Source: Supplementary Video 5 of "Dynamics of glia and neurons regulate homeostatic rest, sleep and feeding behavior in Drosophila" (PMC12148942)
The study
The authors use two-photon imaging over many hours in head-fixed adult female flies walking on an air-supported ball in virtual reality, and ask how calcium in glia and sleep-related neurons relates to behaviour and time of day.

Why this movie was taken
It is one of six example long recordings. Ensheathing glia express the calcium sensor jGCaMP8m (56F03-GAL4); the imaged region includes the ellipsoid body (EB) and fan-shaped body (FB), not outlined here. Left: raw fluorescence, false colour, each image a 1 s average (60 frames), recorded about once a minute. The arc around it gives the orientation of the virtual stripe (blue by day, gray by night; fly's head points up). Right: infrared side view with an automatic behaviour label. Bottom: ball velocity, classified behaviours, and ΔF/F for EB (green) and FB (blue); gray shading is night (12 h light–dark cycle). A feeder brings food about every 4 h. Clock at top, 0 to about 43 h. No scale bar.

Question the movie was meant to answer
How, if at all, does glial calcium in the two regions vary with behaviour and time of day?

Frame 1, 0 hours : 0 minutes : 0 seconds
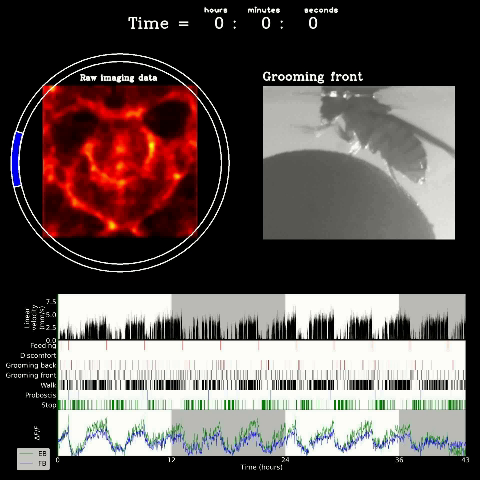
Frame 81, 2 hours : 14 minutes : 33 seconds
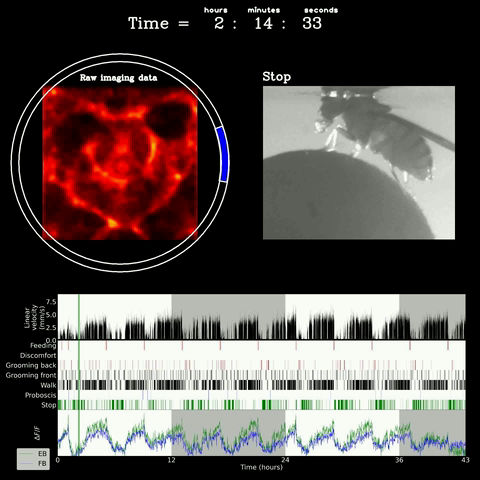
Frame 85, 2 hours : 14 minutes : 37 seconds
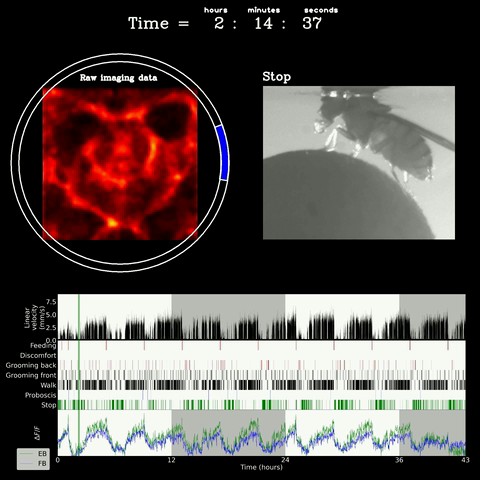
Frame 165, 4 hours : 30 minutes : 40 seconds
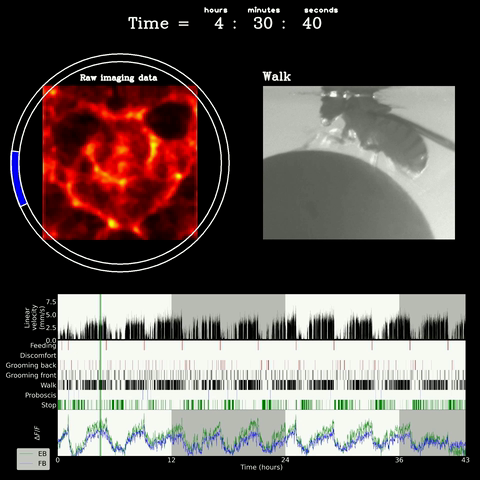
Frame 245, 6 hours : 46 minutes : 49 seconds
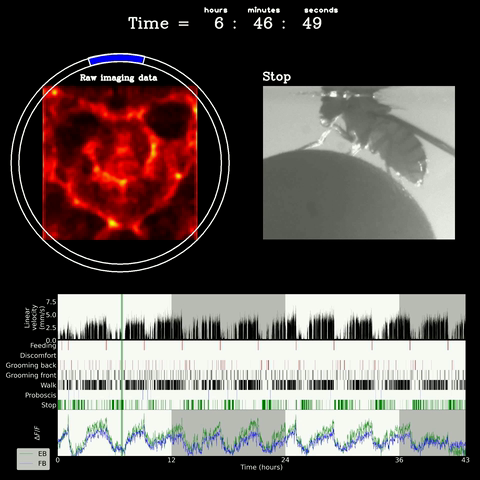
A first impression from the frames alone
Glial calcium starts to fall at the meal, before rest consolidates. Seen: after most meals both traces turn down at the feeding mark and lose more than half their height before stops become dense, some 20 to 50 minutes later. The meals near 29 and 41 h are exceptions. If calcium were cleared only by rest or sleep, the fall should follow the stops. Inference: a gut, nutrient or satiety signal, or the end of vigorous walking, may discharge the ensheathing glia first, with rest deepening the drop. That would make this glial signal a joint readout of feeding and rest. Walking already falls at the meal, so the cause is open.

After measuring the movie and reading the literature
Glial calcium falls when fed flies stop walking
In this fly the glial calcium signal drops at each meal, but walking collapses at the same time, and the authors already tested feeding as the cause and concluded that rest, not food, lowers the signal.

Ensheathing glia in this fly charge up while it walks and discharge afterwards. The first reader noticed that discharge begins at the meal, before Stop labels become dense, and asked whether food itself discharges the glia.

One limit comes first. This fly has no comparable end of walking without a meal: none at strict thresholds, and three weak ones, from lower calcium, that barely fell. The movie alone cannot separate food from loss of walking.

The timing is partly right. I rebuilt the traces at 6.3 minutes per pixel and aligned eleven meals. The mean EB and FB signals lose more than half their fall within 13 to 25 minutes, and the fall is large at ten of eleven. Stops become dense 25 to 38 minutes after six meals, and at once at 29 and 41 h. But velocity collapses within 0 to 13 minutes of all eleven, and grooming, brief steps and pauses fill the gap. Calcium does not measurably precede the end of walking.

The other five fly movies also show falls at meals when walking is lost. In those flies, FB fell by more than a quarter of its range in 12 of 14 separate ends of walking without a meal. With behaviour and starting level matched, FB fell more at meals in only 12 of 25.

Some measurements go the other way. EB fell more at meals in 19 of 29 matched cases and in all six flies (p = 0.012), and shifted pseudo-meals did not reproduce this, though one shift gave an opposite difference, so the test is noisy. FB in this fly fell more than its controls, and a regression kept a meal term. Rendered rows measure effort imperfectly.

The paper took up this question. Blocking the ball after meals, in 11 trials from 5 flies, kept calcium high until release; the authors conclude that rest, not feeding, lowers it. Meals during mechanical sleep deprivation did not reset it either (read by eye). Calcium also falls during grooming, which can explain why it drops before Stop is dense. An immediate meal reset is assigned to dFB neurons. That flies sleep more after meals was known.

Seen: calcium and walking fall together at meals. Tested by the authors: feeding without rest does not lower calcium. Untested: a small food effect, mainly in EB, masked by struggling. I give that about 10%. Otherwise the finding is ordinary and already answered in the source paper.

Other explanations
1. Gut, nutrient or satiety signal as the main cause: about 5%. For: residual meal term (EB -0.75, FB -0.44 range units per h in the first 15 min). Against: calcium stays high when fed flies are kept active; it rises around meals given every 26 min, with brief walking; meals during rest give no fall in Supplementary Fig. 18a, d, g before effort raises it.
2. Small feeding contribution, mainly EB, on top of loss of effort: about 12%. For: EB excess in 19 of 29 meals and 6 of 6 flies, absent at four pseudo-meal shifts; partial recovery in Supplementary Fig. 18c,k. Against: no FB excess (12 of 25); velocity also falls in 18c,k; one pseudo-meal shift gave an opposite EB difference at p = 0.005, so this test is noisy.
3. Drawing or timing artefact for the whole effect: about 1%. The fall is many pixels deep and recurs; onset order is limited to 6-13 min.
4. Brain motion or focus change at feeding: about 2%. Brief downward spikes near feeding in Supplementary Fig. 18 could be motion, but the fall lasts about 50 min. The raw images come in short clips every 2.25 h and do not cover the transitions, so this was not measured.

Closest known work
Nearest: PMC12148942 (opened), the source paper: same flies and post-meal falls, with direct tests of feeding against rest. Left as new: only the lag between half-fall and dense Stop labels, and an unproven EB excess at meals.
PMC5119887, Postprandial sleep mechanics in Drosophila (passages opened): sleep rises after meals for about 20-40 min and scales with volume, protein and salt. Same behaviour; no glial imaging in the passages read.
PMC10849968 (abstract opening only): glial transcriptomes follow sleep homeostasis and clock; no meals in what was read.
PMC8089096 (abstract opening only): glucose-sensing satiety neurons, not glia.
Five searches found no paper on a meal-triggered fall in ensheathing-glia calcium.

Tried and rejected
A first match without starting calcium gave larger falls at meals (EB -0.48 against -0.26; FB -0.43 against -0.30; n = 39); set aside because meals begin near the peak, where decay is fastest. A regression with level still left a meal term, but its meal list had double detections and its stop and walk terms were poorly determined. The tighter match covers 29 (EB) or 25 (FB) of 60 meals; only 5 per region are from the main fly. My earlier comparison of 20 no-meal with 27 meal points pooled different flies and counted neighbouring pixels; separate episodes replace it: 14 strict, none in the main fly. With looser thresholds many no-meal pauses in flies 1, 4 and 5 show little fall. Meals with continued walking were too few and mostly at lower calcium to decide.

